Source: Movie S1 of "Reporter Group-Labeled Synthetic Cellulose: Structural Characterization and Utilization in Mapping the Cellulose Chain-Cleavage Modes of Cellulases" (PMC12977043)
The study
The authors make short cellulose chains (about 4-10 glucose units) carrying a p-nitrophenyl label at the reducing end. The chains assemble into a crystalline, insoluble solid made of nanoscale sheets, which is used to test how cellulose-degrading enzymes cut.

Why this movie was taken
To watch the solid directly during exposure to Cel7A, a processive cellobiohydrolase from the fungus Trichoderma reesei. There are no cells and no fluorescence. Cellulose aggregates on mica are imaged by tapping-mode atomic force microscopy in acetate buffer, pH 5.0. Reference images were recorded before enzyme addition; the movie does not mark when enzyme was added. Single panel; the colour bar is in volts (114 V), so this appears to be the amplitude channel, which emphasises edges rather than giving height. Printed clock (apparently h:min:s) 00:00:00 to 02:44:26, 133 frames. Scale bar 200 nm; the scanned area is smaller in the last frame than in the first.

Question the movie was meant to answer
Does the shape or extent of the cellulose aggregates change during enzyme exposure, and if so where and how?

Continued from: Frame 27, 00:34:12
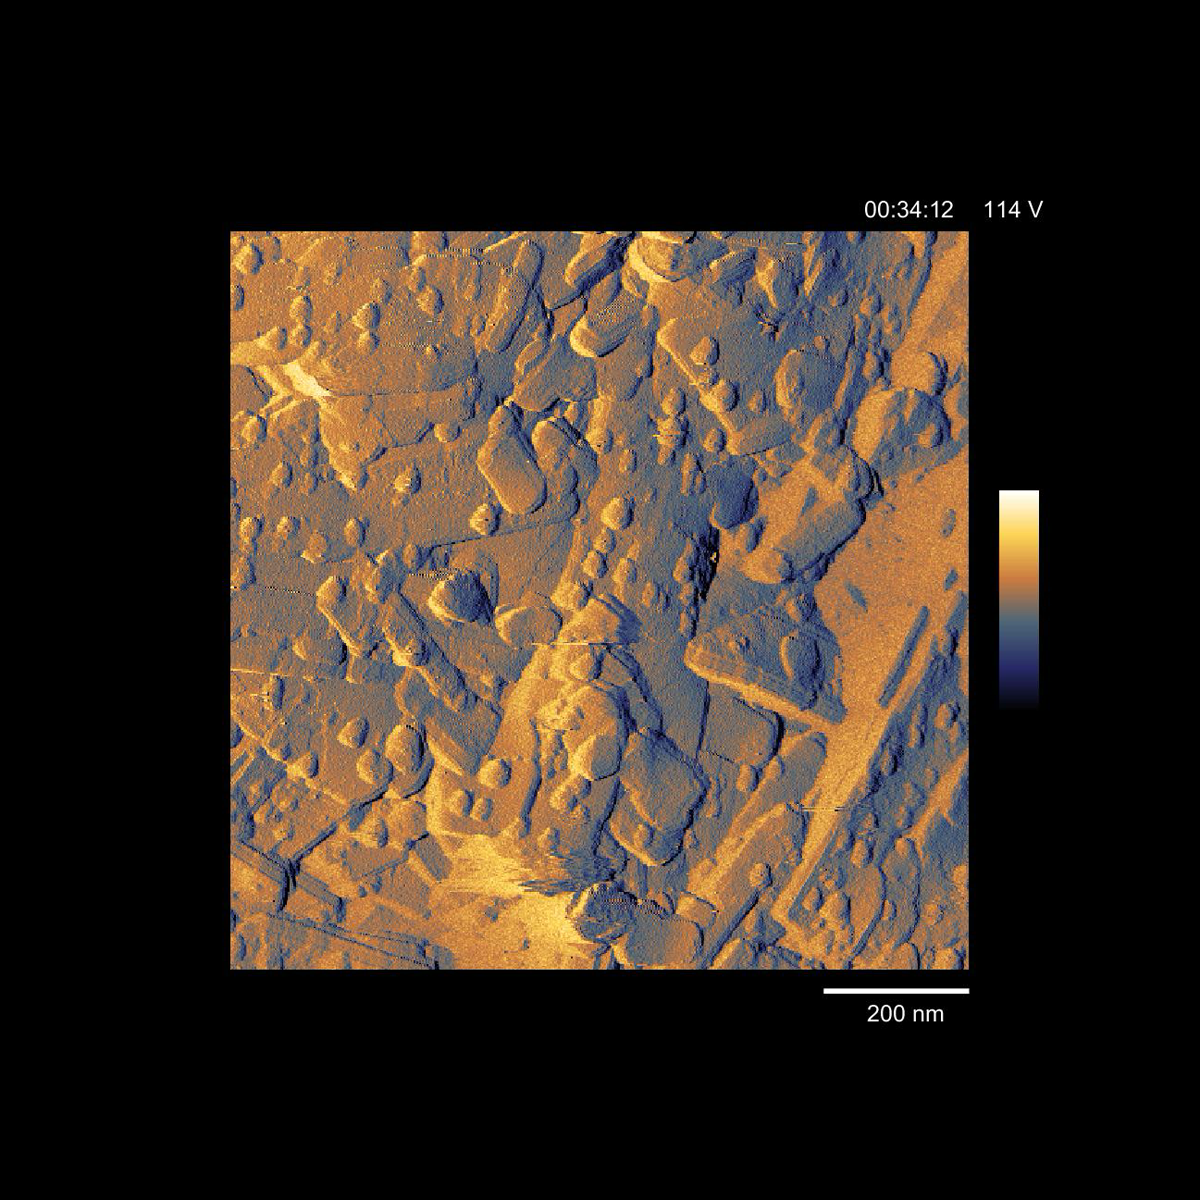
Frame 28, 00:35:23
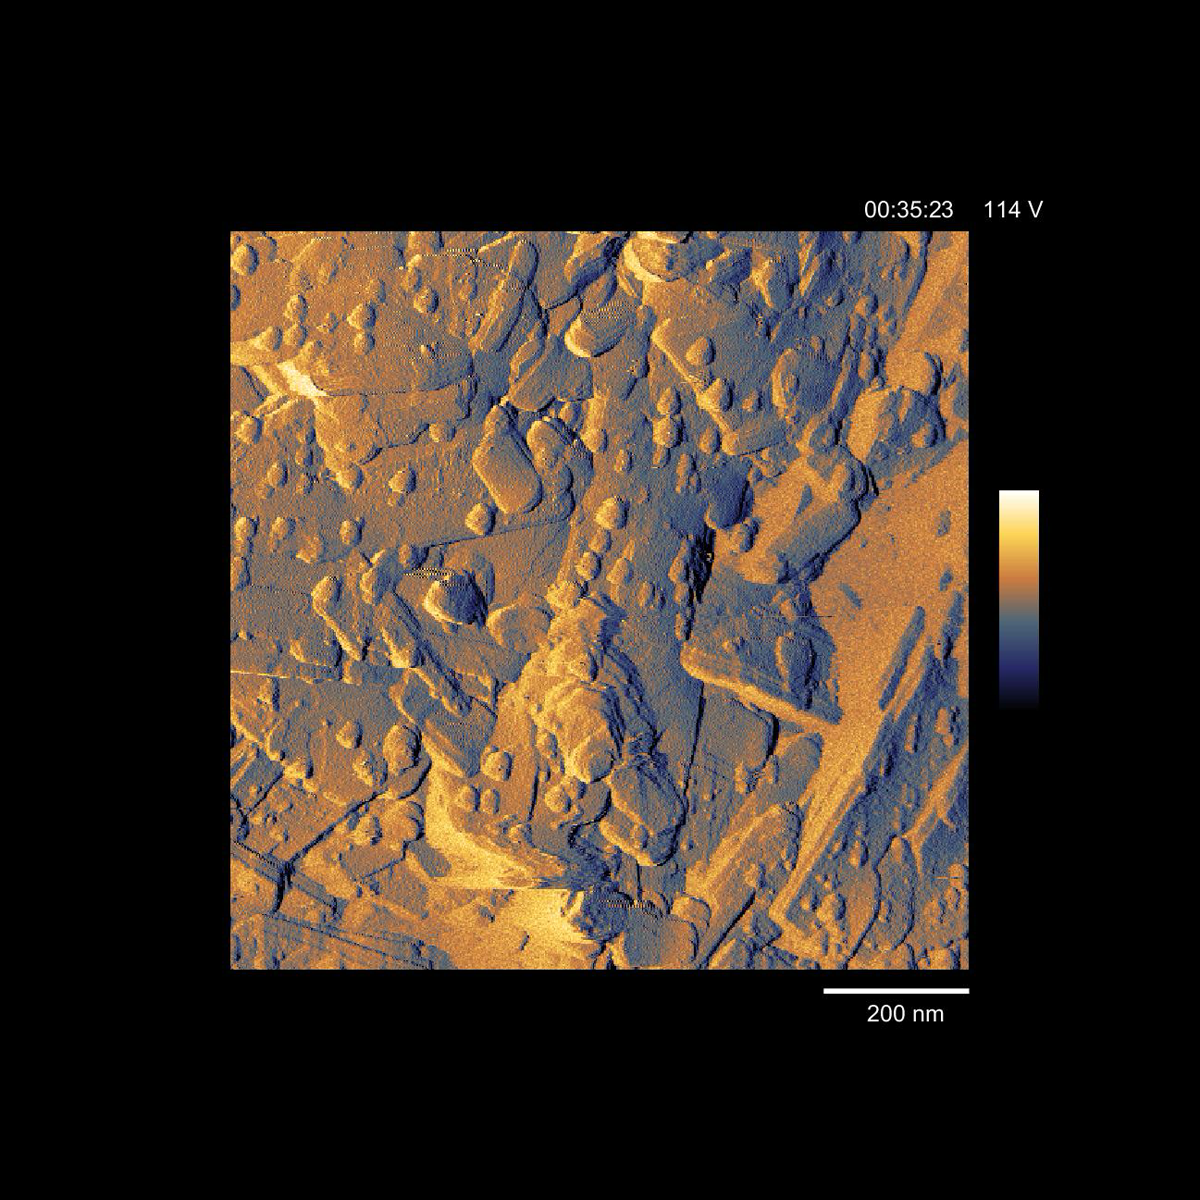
The central aggregate's upper layers are still slipping over one another, and its lower layers now change too. The angular plate on its flank has narrowed by roughly 25 nm on its outer side, mostly through loss of its projecting corner. More of the straight edge of the sheet beneath is now exposed, while the plate's lower end and the step under it stay put. Such a one-sided change within about a minute suggests the top sheet slid, turned or broke, rather than being trimmed evenly by Cel7A. Above it, a longer body with closely spaced ridges replaces the blockier relief, probably stacked sheets shifted out of register.

At the foot, the sheet's border turns from nearly straight to oblique and a curved notch opens beside it. This could be real loss of cellulose, but streaking there still points to material moving under the tip, so later scans must show whether the notch persists. Surrounding sheets, ribbons and the lodged lump remain essentially unchanged.

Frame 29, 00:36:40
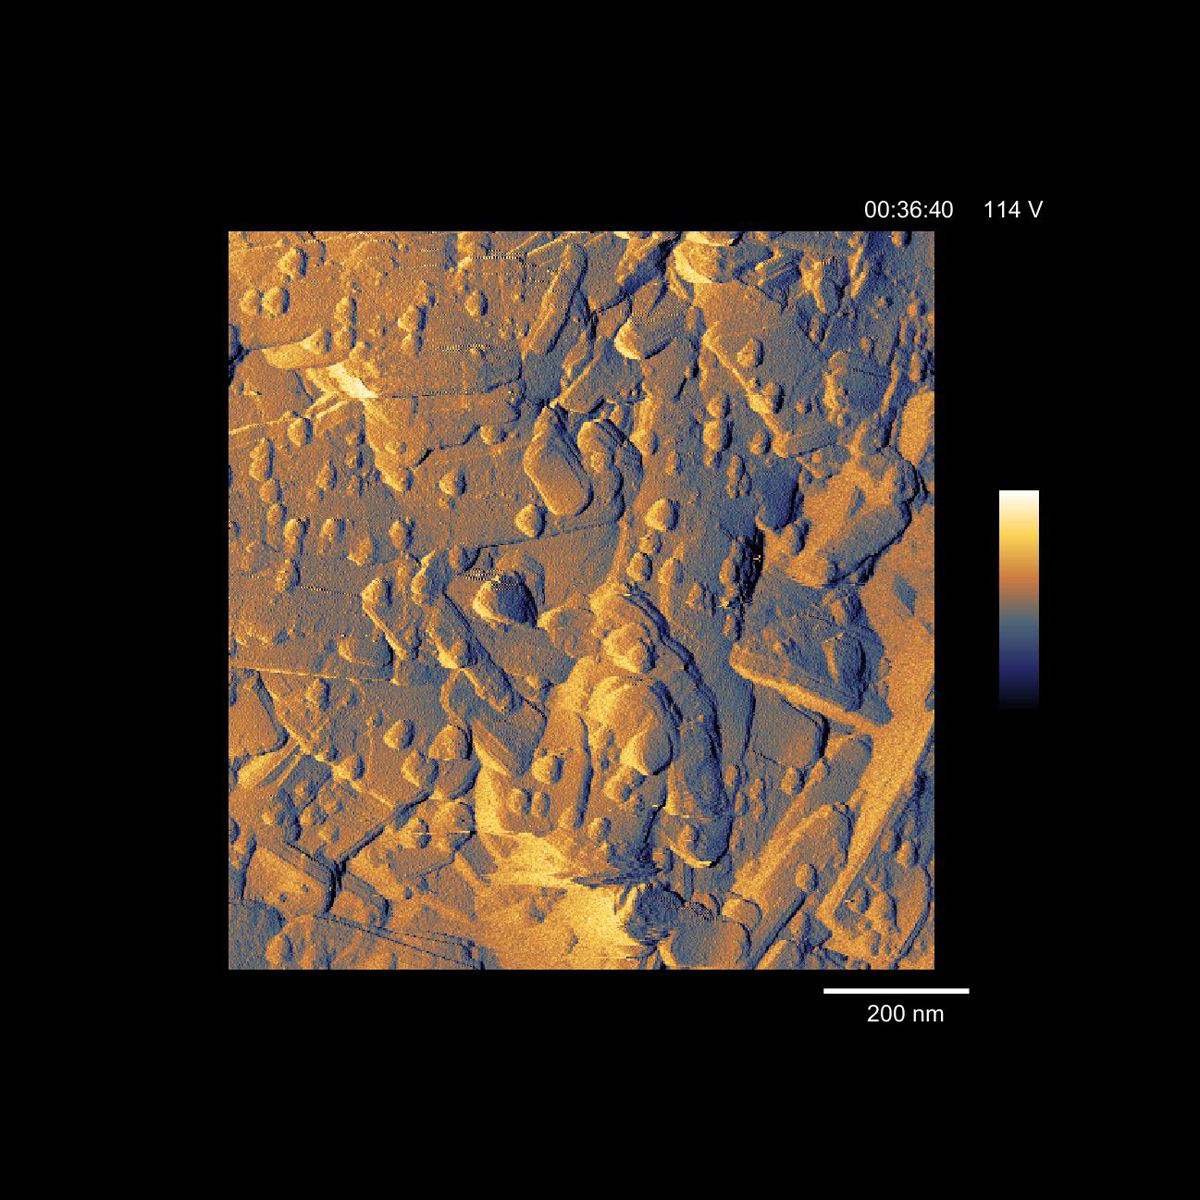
The central aggregate's outer layers have slipped again, this time into a neater stack. The ridged, ragged flank is replaced by a long, nearly continuous sheet with smooth parallel edges, while the rounded end beside it and the tip at its foot keep their places once the drift of about 70 nm is allowed for. The angular plate that had narrowed is now covered by or merged into this longer outline, supporting sliding over trimming by Cel7A. The curved notch is no longer clear among the streaks, so it cannot be counted as loss.

Beside this flank, small bodies about 20 nm wide now interrupt the lower part of a straight sheet edge; they are probably displaced fragments. On the flatter ground farther out, a thin sliver now appears as a diamond-shaped platelet roughly 50 nm long, perhaps reoriented or joined by another piece. Neither change shows digestion. The larger surrounding sheets keep their borders, and the outer ribbons are mostly out of view, not lost.

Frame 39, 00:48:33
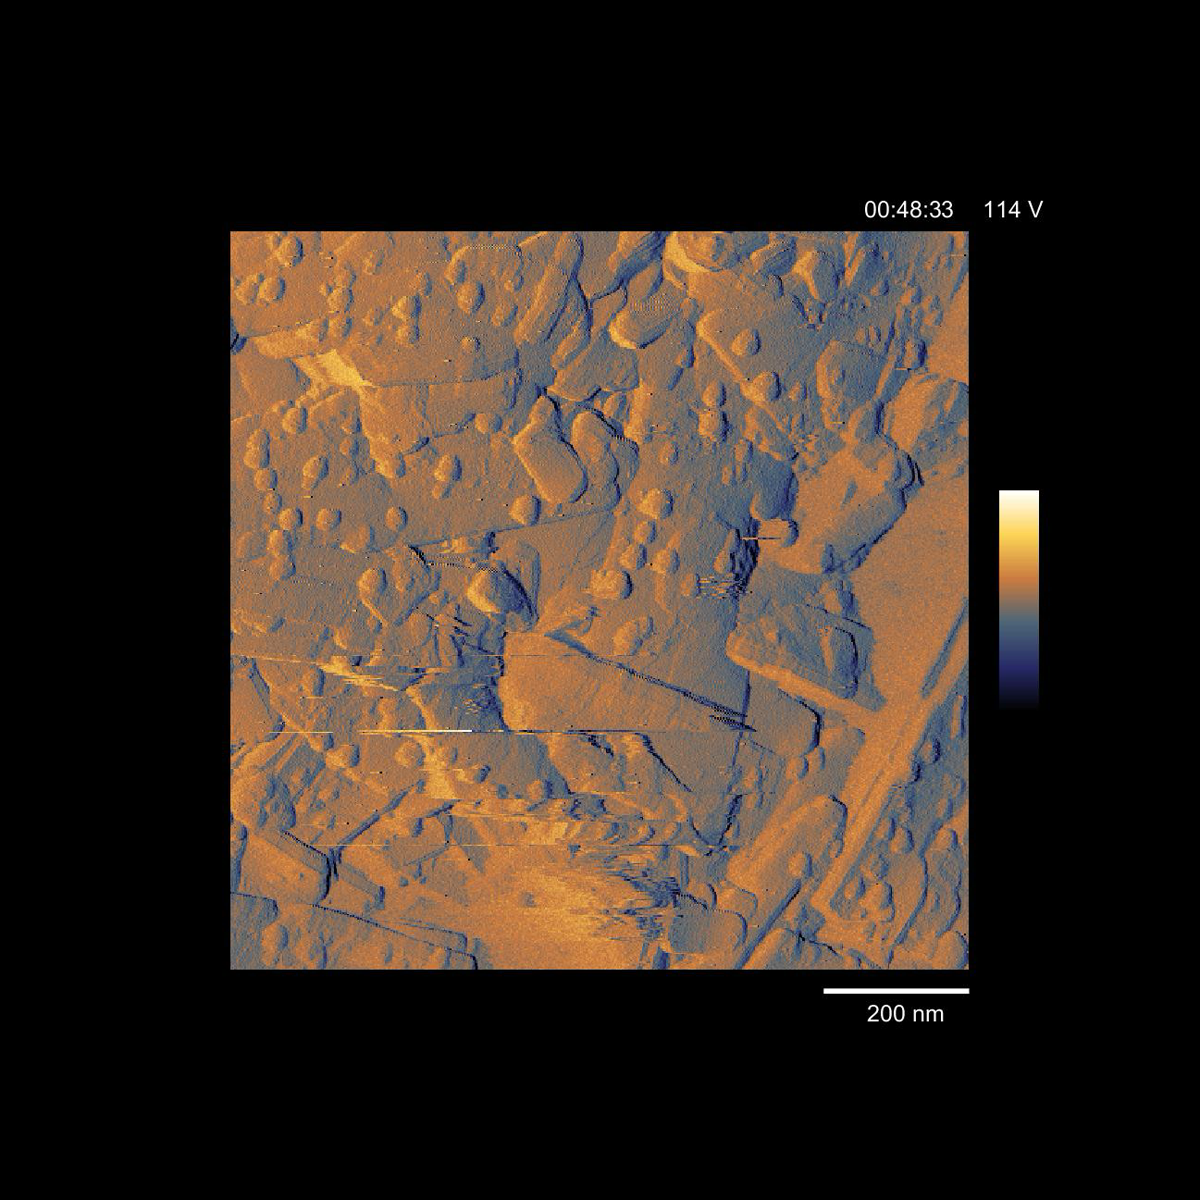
The tall central aggregate has now come apart, its largest loss so far, and it went in pieces. At 39:02 and 40:14 high blocks on its inner flank are cut off abruptly mid-scan, so they were being moved under the tip. By 42:36 an upright body stands where a narrow sheet had lain, and by 44:59 both it and most of the aggregate's upper part are gone, baring flat sheets. A lobed remnant lasts to 46:10 but is no longer recognisable at 48:33. The neat stack of 36:40 was therefore only transient.

A broad angular plate, roughly 300 nm long, now lies across the site but ends along a single scan line, so it probably shifted during imaging and that border is not an eroded rim. Unlike earlier reshuffling, bulky material has left without an obvious new pile nearby, probably swept away. Cel7A may have loosened contacts, but neighbouring sheets keep their borders, so digestion remains unshown. The small diamond-shaped platelet has also gone from its place.

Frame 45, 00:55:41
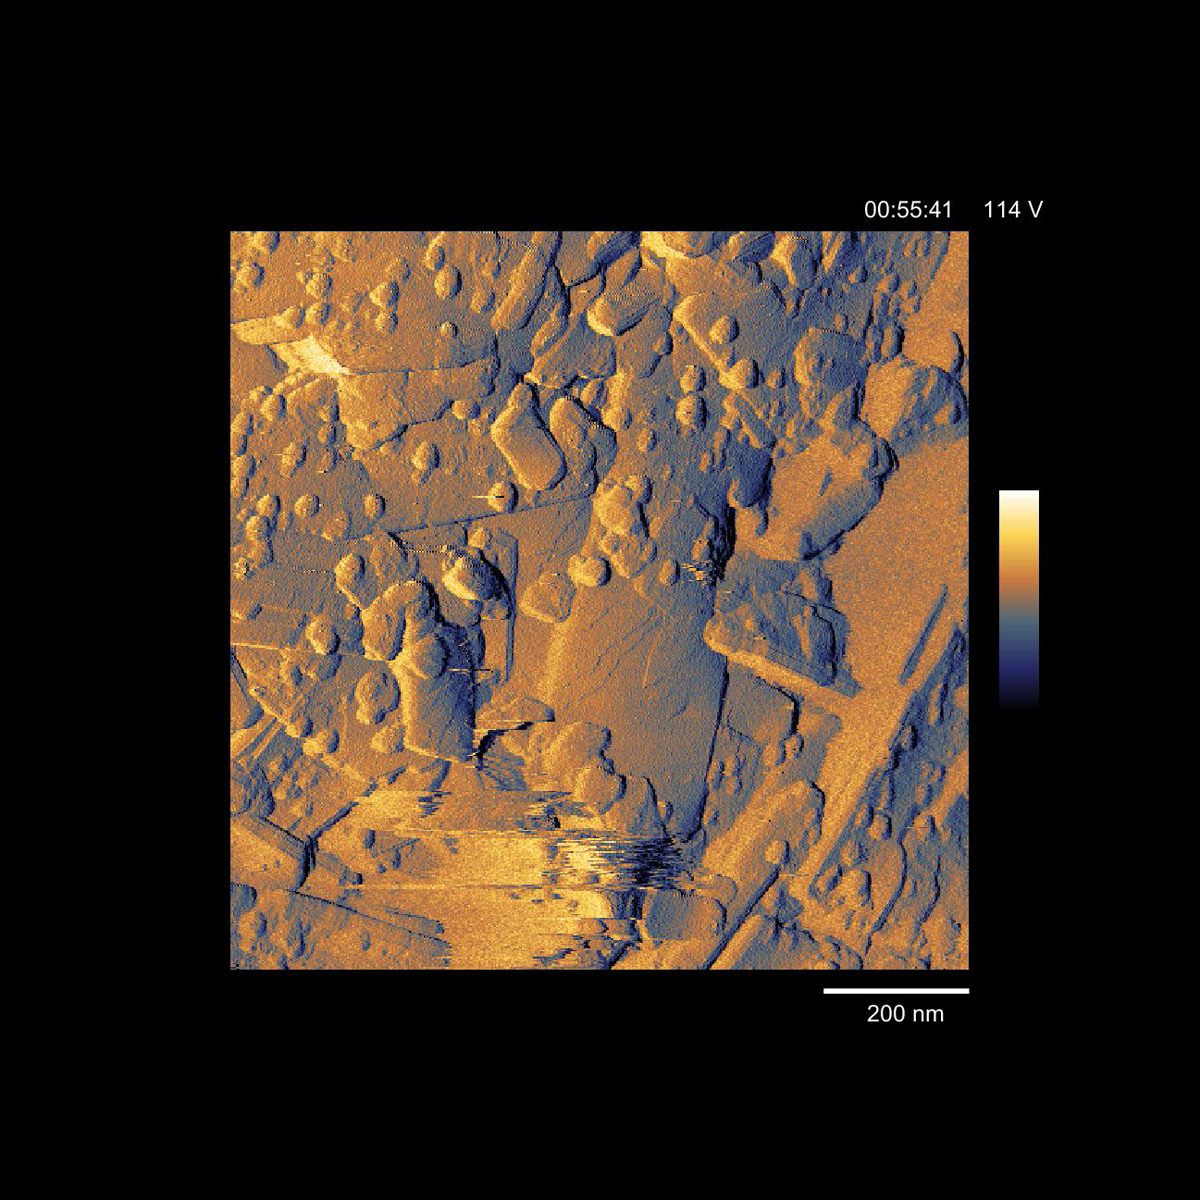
The collapsed aggregate is being redistributed rather than digested. The angular plate has left the site by 49:44, baring a broad flat sheet, and a thick block about 100 nm wide now stands on the inner side of that sheet. The block keeps much the same outline while smaller pieces gather around its top. Lumps also collect along the sheet's upper border, and one on its face comes into view by 50:56 and is gone by 54:30. Blocks at the sheet's foot change form in every scan, with streaks marking material still moving under the tip.

These new piles correct my 48:33 suggestion that the bulk was probably swept away: some of it has probably been redeposited nearby.

The bared sheet is the better test of Cel7A. Its long straight side shows no clear retreat over about 6 min, and the fine oblique lines on its face, perhaps steps or scratches, show no clear spread. Most surrounding sheets and ribbons share only a drift of about 35–40 nm.

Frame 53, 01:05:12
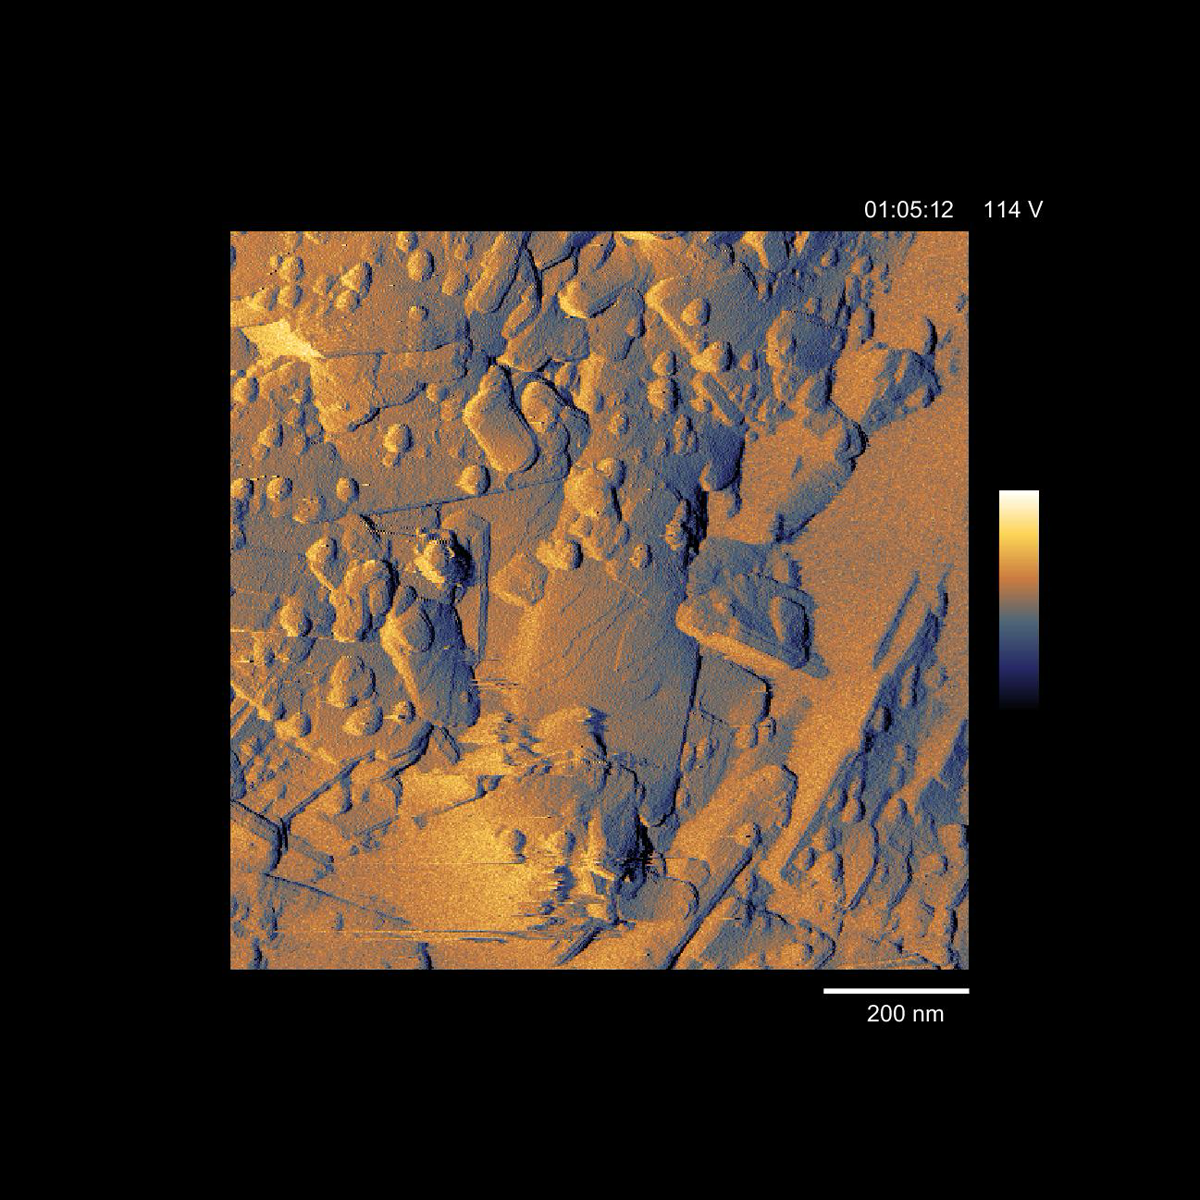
The redeposited cellulose is still poorly anchored. Between 59:15 and 1:00:26 the thick block pivots, its lower end swinging toward the broad bared sheet while the small pieces that capped it stay behind as a separate cluster. The block then largely holds its new tilt, so the earlier pile was a temporary contact rather than a stable bond.

At the sheet's foot, loose material gathers into a tall body by 59:15. Parallel ridges along its side by 1:00:26 suggest stacked sheets seen edge-on. Its outline keeps changing until 1:04:01, but one scan later the body is mostly gone, leaving a broad, lower plate with an angular upper border and streaked remnants. Loss that abrupt fits toppling or sliding under the tip better than processive cutting by Cel7A, though weakening by enzyme remains possible.

The bared sheet's long side and fine lines show no clear erosion over these further 10 min, after allowing for roughly 45 nm of shared drift.

